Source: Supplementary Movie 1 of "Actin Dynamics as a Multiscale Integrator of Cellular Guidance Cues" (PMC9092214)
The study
The authors film actin in neutrophil-like cells (differentiated HL60, a human line) exposed to electric fields on flat or nanoridged resin, to study how cells handle several guidance cues.

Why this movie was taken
It is the flat-surface case, without ridges. The cell expresses YFP-actin, the only marker; brighter means more actin. The surface is fibronectin-coated and the medium contains 1 µM fMLP. A horizontal 10 V/cm field is applied, cathode to the left before time 0 and to the right after its reversal at time 0. Spinning-disk confocal, 60× objective, one image every 2 s. Single panel, scale bar 10 µm. The display is blue in the first frame and red in the last; this is not a second marker and probably marks before and after reversal. The printed clock reads -2 min first and -5 min last, so its sign late in the movie is doubtful.

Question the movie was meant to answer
How do the actin distribution and movement of a cell on a flat surface compare before and after the field is reversed?

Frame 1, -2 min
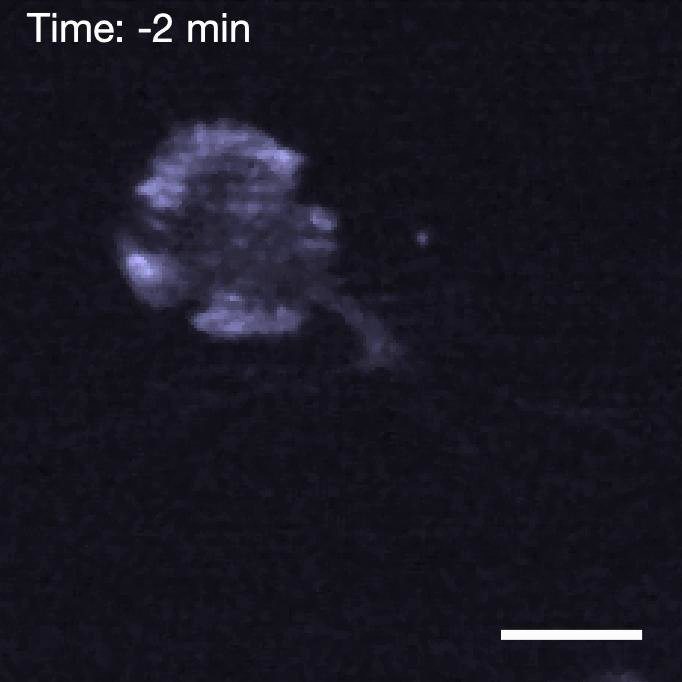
The system is a crawling neutrophil-like cell, which moves by polymerising branched actin (Arp2/3 and WAVE, downstream of Rac) into protrusions at its front, while RhoA-driven myosin contraction retracts the rear, as known from other work. Fibronectin gives integrins a grip, and fMLP, presumably uniform here, stimulates formyl peptide receptors and promotes actin assembly without supplying a direction. The electric field supplies the direction: differentiated HL60 cells usually migrate toward the cathode, though how they sense the field is unsettled. The surface is probably ridged parallel to the field rather than flat as the background states, because faint straight actin streaks already run along the field across the cell's interior, and the study's flat-surface cells show none. In other work, WASP gathers where ridges indent neutrophil-like cells, helps recruit Arp2/3 to such sites and aligns movement along the ridges (PMC8719638). Reversing the field therefore asks whether the cell makes a new front on its opposite side or steers its existing front around.

Two minutes before reversal, the cell is spread about 15 µm wide and its YFP-actin is concentrated in several separate peripheral patches around a dimmer centre. The most intense patch lies on the cathode-facing side, but a broad arc along the upper margin and another patch along the lower margin suggest several protrusive zones rather than one dominant front. A thin, actin-poor tail trails from the anode side, obliquely downward, probably a retraction tail still attached to the fibronectin. Together these suggest a cell polarised roughly toward the cathode, although a single frame cannot show that it is moving that way.

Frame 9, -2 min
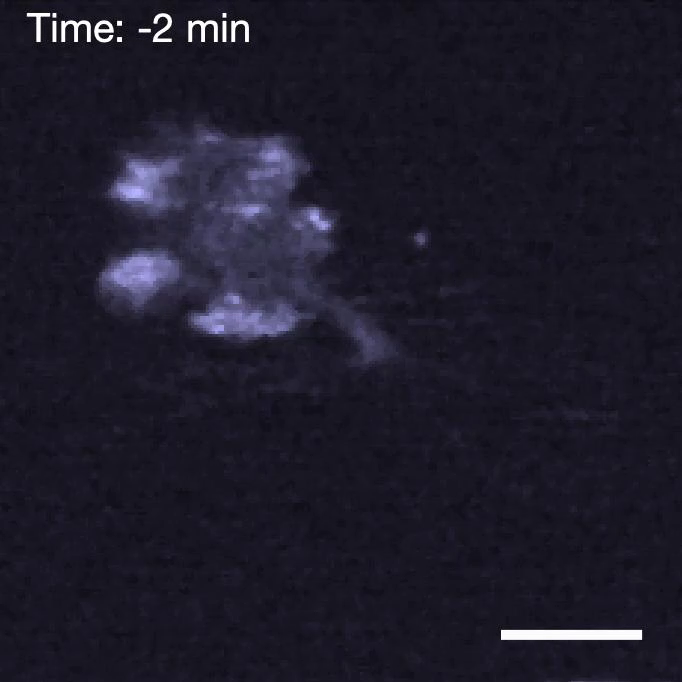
The cell is pushing out toward the cathode through two separate protrusions while its rear stays anchored. Both cathode-facing actin patches advance by about 1.5–2 µm in 16 s, and the lower one widens from a compact patch into a broad lobe, as expected if branched actin keeps assembling at their edges. The actin-poor cleft between them persists, so the front is split into competing lobes.

Meanwhile the arc along the upper margin dims and breaks up, leaving the upper cathode-side lobe and a cluster on the anode side. Filament turnover has probably outpaced assembly there, though membrane lifting out of the confocal plane could also dim it. The lower-margin patch stays bright without advancing, and a small anode-side patch brightens in place. The tail barely shortens, so protrusion is running ahead of retraction. This strengthens the earlier inference of cathode-directed polarity, although the cell body has hardly moved.

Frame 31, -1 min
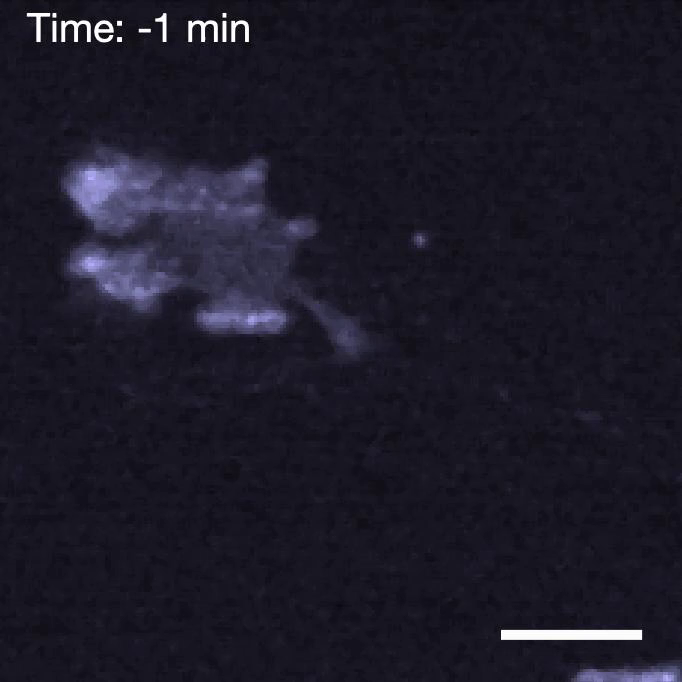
The cell is now translocating toward the cathode, because its rear has begun to follow its front. Over about 40 s the upper lobe advances roughly 3 µm and the lower about 2 µm. The anode-side edge draws in, its actin patches shrinking to small knobs, and the tail tip shortens by nearly 2 µm, probably through myosin contraction and loosening adhesions.

The two lobes diverge. The lower one first enlarges with actin strongest around its rim, then stalls and breaks into a ragged lobe with a small bright tip. The upper one keeps advancing and broadens, joined by a continuous actin band to the anode-side upper corner. It may be gaining in a competition for Rac-driven assembly or shared membrane tension, though neither has eliminated the other.

The lower-margin patch narrows into a bar but stays nearly fixed on the substrate, suggesting an adhesive, non-protruding actin zone. With the field not yet reversed, this supports cathode-directed polarity.

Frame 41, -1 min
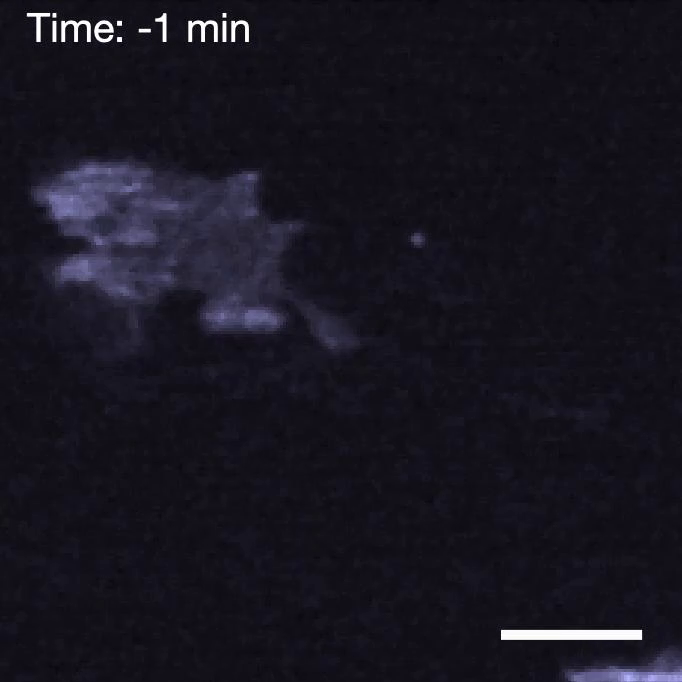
The cell is joining its two cathode-facing lobes into one broader front. In just under 20 s, actin-containing cytoplasm fills the inner part of the cleft, leaving only a notch at the leading edge. The upper lobe advances about 2 µm and the lower about 1 µm. This weakens the earlier idea of competition in which one lobe wins: the upper lobe leads, but the lower one is being incorporated.

Actin in the upper lobe changes from a compact tip into a sheet of patches and short streaks along the field, about 1.3 µm apart, probably as assembly spreads over several ridges and older filaments turn over behind them. The band toward the anode-side corner fades and the knob there thins to a faint spike, sharpening the polarity. Some dimming is shared with the background, so absolute loss of actin is uncertain.

The tail shortens by less than 1 µm, while the lower-margin bar holds its place, consistent with persistent adhesion. A faint veil appears below the lower lobe, perhaps a thin new protrusion.

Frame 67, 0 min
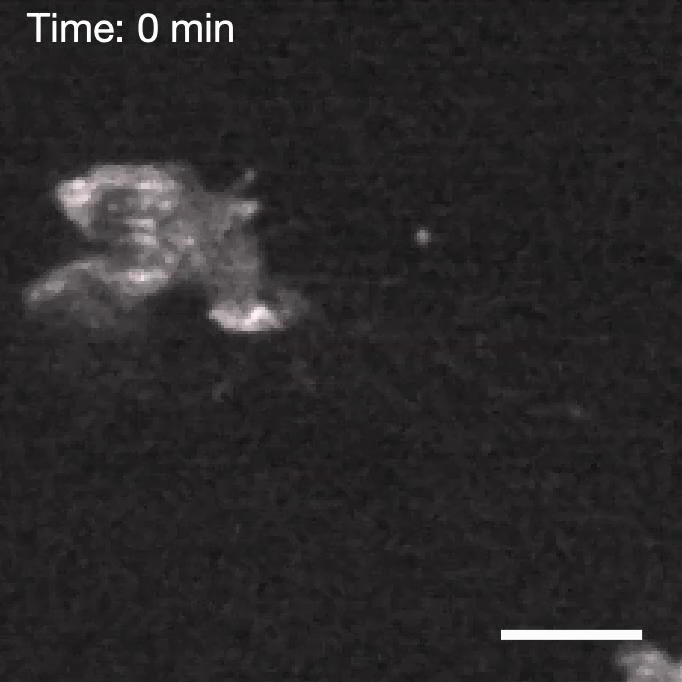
The cell is shifting its protrusion from the upper lobe to the lower one, and this begins just before the field reverses. The upper lobe reaches its furthest point, then withdraws nearly 2 µm while its actin becomes a rim around a dimmer, streaked interior, probably because assembly stalls and filaments behind the edge disassemble. The faint veil below the lower lobe fills with actin and extends about 2 µm, supporting the idea that it was a thin new protrusion. The cleft reopens, so the earlier fusion into one broad front was incomplete; the lobes may still compete.

The rear retracts faster: the tail shortens by 3–4 µm toward the lower-margin actin bar, consistent with contraction and adhesion release, leaving thin spikes at the upper rear corner. The bar stays nearly fixed and concentrates actin.

The frame interval and clock put reversal about 12 s before the end of this interval, and the upper lobe starts withdrawing some 10–15 s before that, so reversal probably did not trigger it. No clear front has formed toward the new cathode.

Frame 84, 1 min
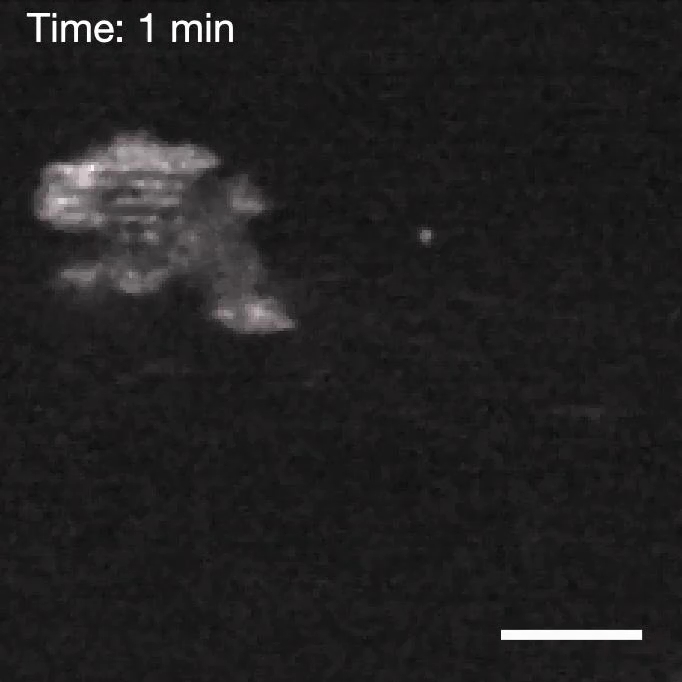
The cell is rebuilding its upper front and extending it along the margin perpendicular to the field, while the lower lobe collapses. Over about half a minute, actin first thickens into a continuous band along the upper margin. The band then pushes outward by roughly 2 µm and its end lengthens by nearly 3 µm toward the new cathode, probably as branched assembly spreads sideways from an existing active zone. The lower lobe loses its thin veil and withdraws more than 2 µm, so the earlier shift toward it was only transient.

The upper lobe also advances about 1.5 µm toward the old cathode, mostly late in the interval, so reversal has not yet switched off the original polarity. No separate front forms at the old rear: its upper spike shortens, and the adhesive bar dims, staying anchored with a slightly more pointed end. This may be the start of steering by the existing front, but a spontaneous lobe switch is equally possible.

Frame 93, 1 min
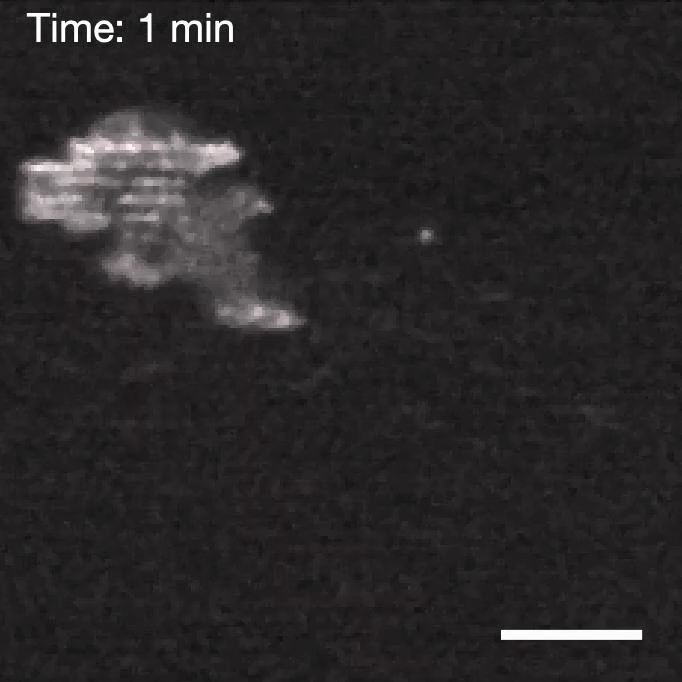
The cell is extending its upper actin zone in opposite directions along the field axis while abandoning its lower lobe. Over roughly 20 s, the front gains about 1 µm toward the old cathode and the upper corner about 1.5 µm toward the new one, so reversal has not yet imposed a single direction. A dim, thin dome, probably a young lamellipodium, also bulges about 1.5 µm outward beyond the bright upper band. The lower lobe loses its spur, withdrawing about 3 µm. At the old rear, the upper knob fades to a small tip, while the adhesive bar thins and lengthens slightly toward the new cathode.

Actin now lies in straight, parallel streaks about 1.3 µm apart, which hold their position as the edges move and shift only together with debris stuck to the substrate. The pattern therefore belongs to the surface rather than to imaging, which points to templating by nanoridges parallel to the field. Extension both ways along the ridges may reflect contact guidance rather than the reversed field.

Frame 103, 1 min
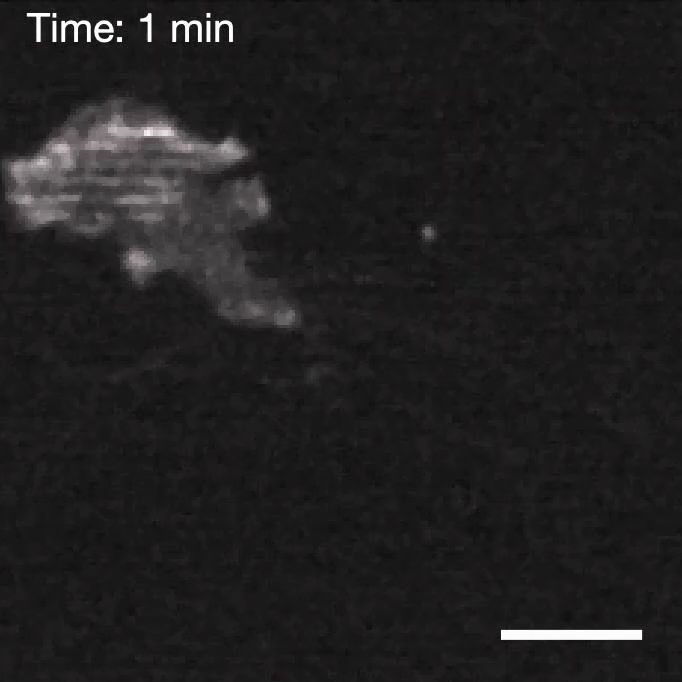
The cell is now broadening its upper front perpendicular to the field, turning the thin dome into an actin-rich lamellipodium. Over roughly 20 s, the dome's edge advances about 1 µm and fills with actin behind it. The bright band does not slide outward but jumps by about 1 µm within a few seconds, nearly one streak spacing, while the inner streaks stay in register. Assembly thus appears to hop from one ridge to the next, probably because ridges favour actin nucleation and grooves do not.

The front still gains about 1 µm toward the old cathode, against barely 0.5 µm at the corner facing the new one, so reversal has not redirected the cell.

The lower lobe contracts to a compact knob, probably a residual adhesion or collapsing ruffle. At the old rear, the faint upper tip thickens into a small actin patch without advancing, so it is not yet a new front. The adhesive bar loses actin contrast but stays anchored; some dimming is shared with the background.

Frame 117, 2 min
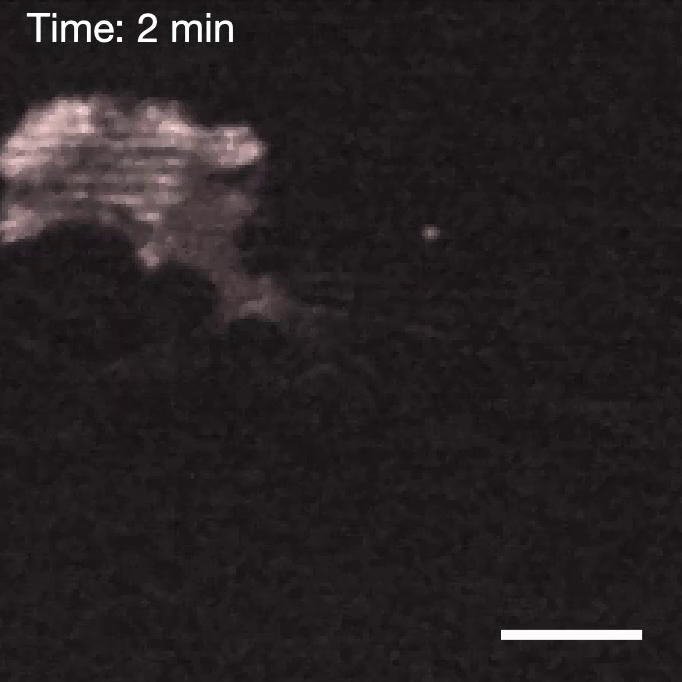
The cell is splitting its broad upper lamellipodium into two stronger actin zones at opposite ends. Over roughly 30 s, the dome stops advancing outward and its middle dims, while the shoulder toward the old cathode fills with actin and pushes out by about 2 µm. The corner facing the new cathode extends about 1 µm and thickens into a blunt knob, making it the clearest candidate yet for turning. Reversal has still not silenced the old front, which now reaches the edge of the recorded field, so its full advance cannot be measured.

The rear is shrinking with little sign of new assembly. The small patch at the old rear fades, weakening any case for a front there. The adhesive bar loses its bright tip and withdraws about 1 µm while the neck above it narrows, probably as myosin pulls on weakening adhesions. The collapsed lower lobe's knob is also drawn inward, so it is no longer firmly anchored. The parallel inner streaks persist, still consistent with ridges.

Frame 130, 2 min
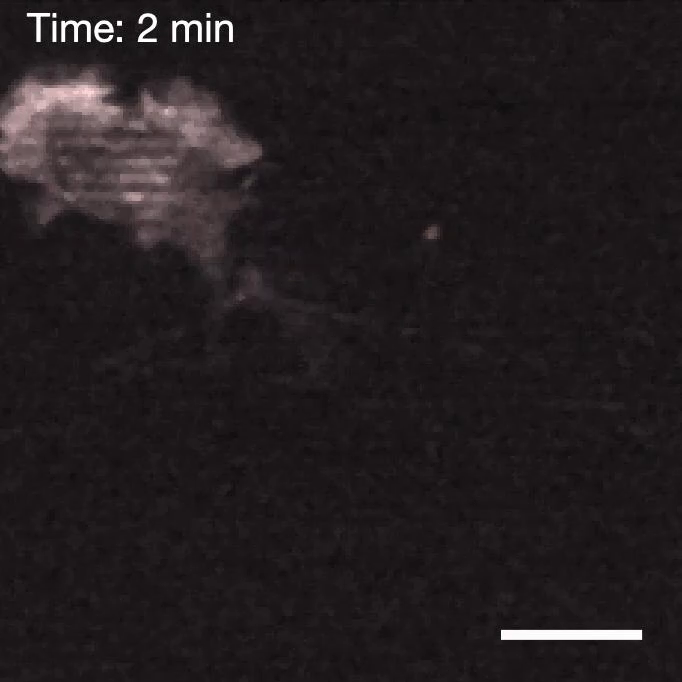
The cell is now migrating mainly perpendicular to the field, led by two actin-rich lobes, as its old-cathode flank and rear withdraw. Over roughly 25 s both lobes push outward by nearly 2 µm. The margin between them stays put, so the dim middle of the lamellipodium becomes a cleft, probably where branched assembly has stopped. The blunt knob facing the new cathode gains almost no ground. Instead, it merges with the neighbouring lobe into one slanting actin band, weakening the case that it leads a turn.

The lower part of the old-cathode flank retracts 2–3 µm to a small spike, the first clear loss of old-front territory since reversal. This could begin gradual steering, but the upper old-front shoulder remains strong. At the rear, the neck becomes almost undetectable and the adhesive bar shrinks to a dim remnant, suggesting contraction against a last attachment. The inner streaks keep their position while the cell moves across them, and the strongest outer streak jumps outward by one spacing, so assembly again passes from ridge to ridge.

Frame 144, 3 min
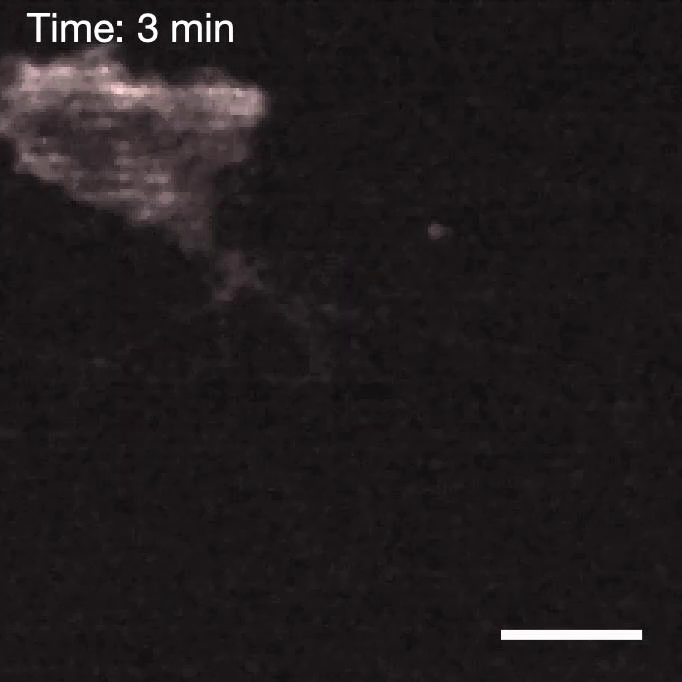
The cell is consolidating its two lobes into one continuous leading edge that still faces perpendicular to the field. Over roughly half a minute, actin fills the cleft by about 2 µm while the lobe tips advance 1 µm or less, so assembly has restarted in the stalled middle. The lobe nearer the new cathode becomes a blunt, actin-rich corner. The older knob below it withdraws about 1 µm, so the cell's reach toward the new cathode barely changes and a turn remains unproven.

The old-cathode flank keeps retreating: its spike disappears and its lower edge draws in 2–3 µm, consistent with contraction where protrusion has stopped. The upper old-front shoulder is still actin-rich, so polarity is rotating rather than flipping.

The rear attachment persists as a branched node, with faint strands fanning out over vacated substrate, probably retraction fibres. It shifts only about 1 µm, still tethering the cell. The strongest outer streak jumps outward by one ridge spacing again, while the inner streaks become patchier as the rear passes over them, as expected if ridge-bound actin disassembles once protrusion has moved on.

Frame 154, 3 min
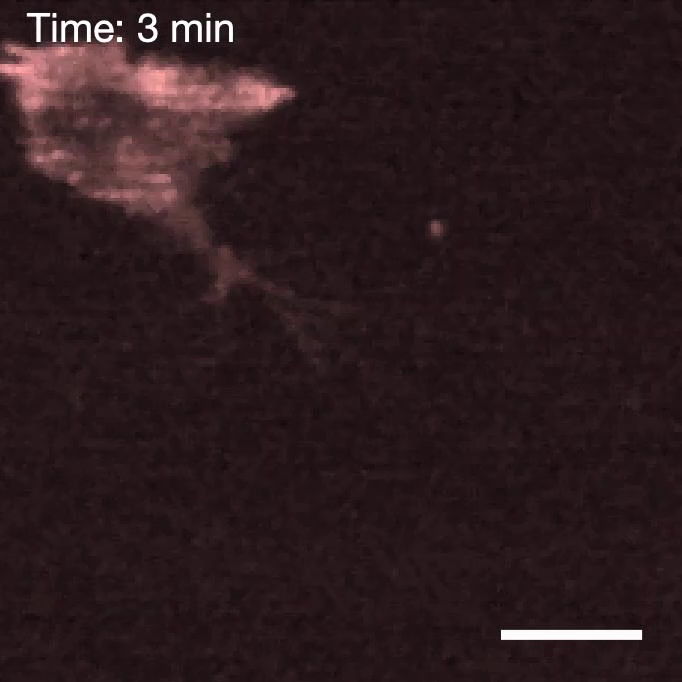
The cell is extending its actin-rich corner toward the new cathode while pulling in the lower old-cathode flank, the clearest hint yet of a turn. Over roughly 20 s the corner advances nearly 2 µm and sharpens from a blunt end into a point, while the flank withdraws about 1 µm. The upper margin also gains up to 1 µm near the old front, where short spikes still reach the edge of the recorded field, so the old polarity persists.

Below the advancing corner the edge draws in by about 1.5 µm, and the neck becomes a taut, continuous tether to the barely moving rear node. This fits contraction against a remaining attachment, with retraction fibres beyond it.

The clock puts this about 3 min after reversal, so the response is slow if the field drives it. Because the point grows along the streak direction, ridges and field could both be guiding it. The display rescales midway, so brightening is uncertain as actin gain.

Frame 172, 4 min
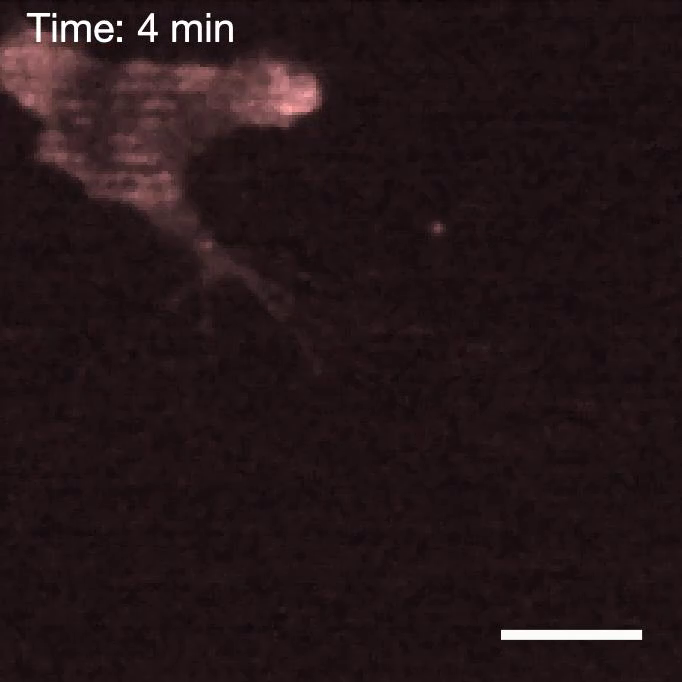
The cell is turning its upper corner into a broad protrusion toward the new cathode, which strengthens the case for a turn. Over roughly 35 s the corner gains about 2 µm, first extending as a point, then rounding into an actin-rich lobe nearly twice as wide. Probably branched assembly has spread along the tip's edge, since the brightest YFP-actin now lies there.

The middle of the upper margin dims and retreats about 1 µm, so the continuous leading edge described earlier was transient. Actin-rich zones now occupy opposite ends, and the old-front shoulder fills out into a rounded lobe cut off by the edge of the recorded field. This looks more like two competing fronts than one rotating front.

Between lobe and tether the edge draws in by nearly 3 µm, consistent with contraction against the rear node, which yields by less than 1 µm. The inner streaks sharpen parallel to the field axis, so contact guidance along ridges could still contribute.

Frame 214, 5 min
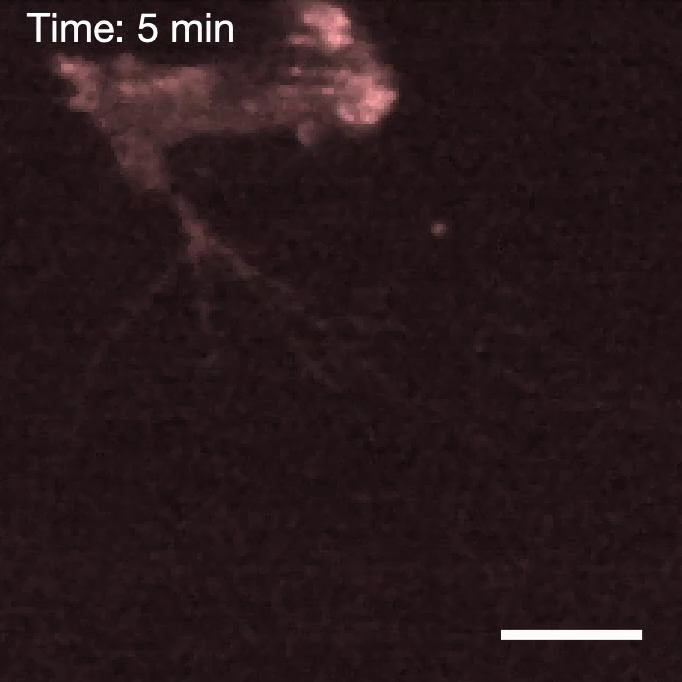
The cell has resolved its competition between fronts: the lobe facing the new cathode now dominates and the old front is collapsing. The new lobe advances steadily, gaining about 5 µm. Midway it fans out, sending a second actin-rich lobe along the perpendicular direction to the edge of the recorded field. The old front keeps its actin at first, then dims and withdraws at least 4 µm after the new lobe is already advancing. This order fits a growing front suppressing its rival, perhaps through membrane tension, which limits secondary fronts in neutrophils (PMC4900667), or shared Rac and actin, though the field could act on both ends.

The body between them thins into a bridge as the lower flank retracts by up to about 5 µm, probably by myosin contraction. The rear node barely moves, leaving a longer tether and spreading retraction fibres. No front arose there, so the cell turned using an existing protrusive margin.

Streaks fade in the old body but appear in the new front, as expected if actin assembles on the ridges wherever protrusion is active.

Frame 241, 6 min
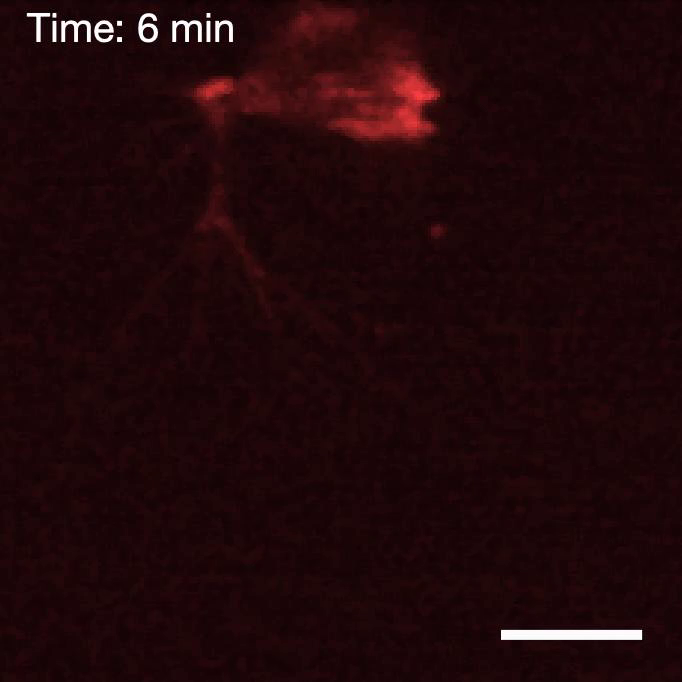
The cell has completed its reversal: the former front is now the trailing end, and contraction there outpaces protrusion. Over roughly 50 s the old front withdraws steadily by about 9 µm, compacting into a small actin-rich knob, while the new front gains only about 3 µm. The body therefore shortens, probably as myosin draws the rear in and its adhesions release.

The new front resolves into two blunt prongs about 2.5 µm apart, continuous with streaks along the field axis. That spacing, near two streak intervals, fits actin guided by ridges, although a split front could also form spontaneously. A dim sheet fills the cleft beneath the perpendicular lobe, merging it with the body.

The flank beside the tether collapses into it early. The rear node then yields by nearly 2 µm and the tether swings after the retreating knob, so the old attachment drags without letting go.

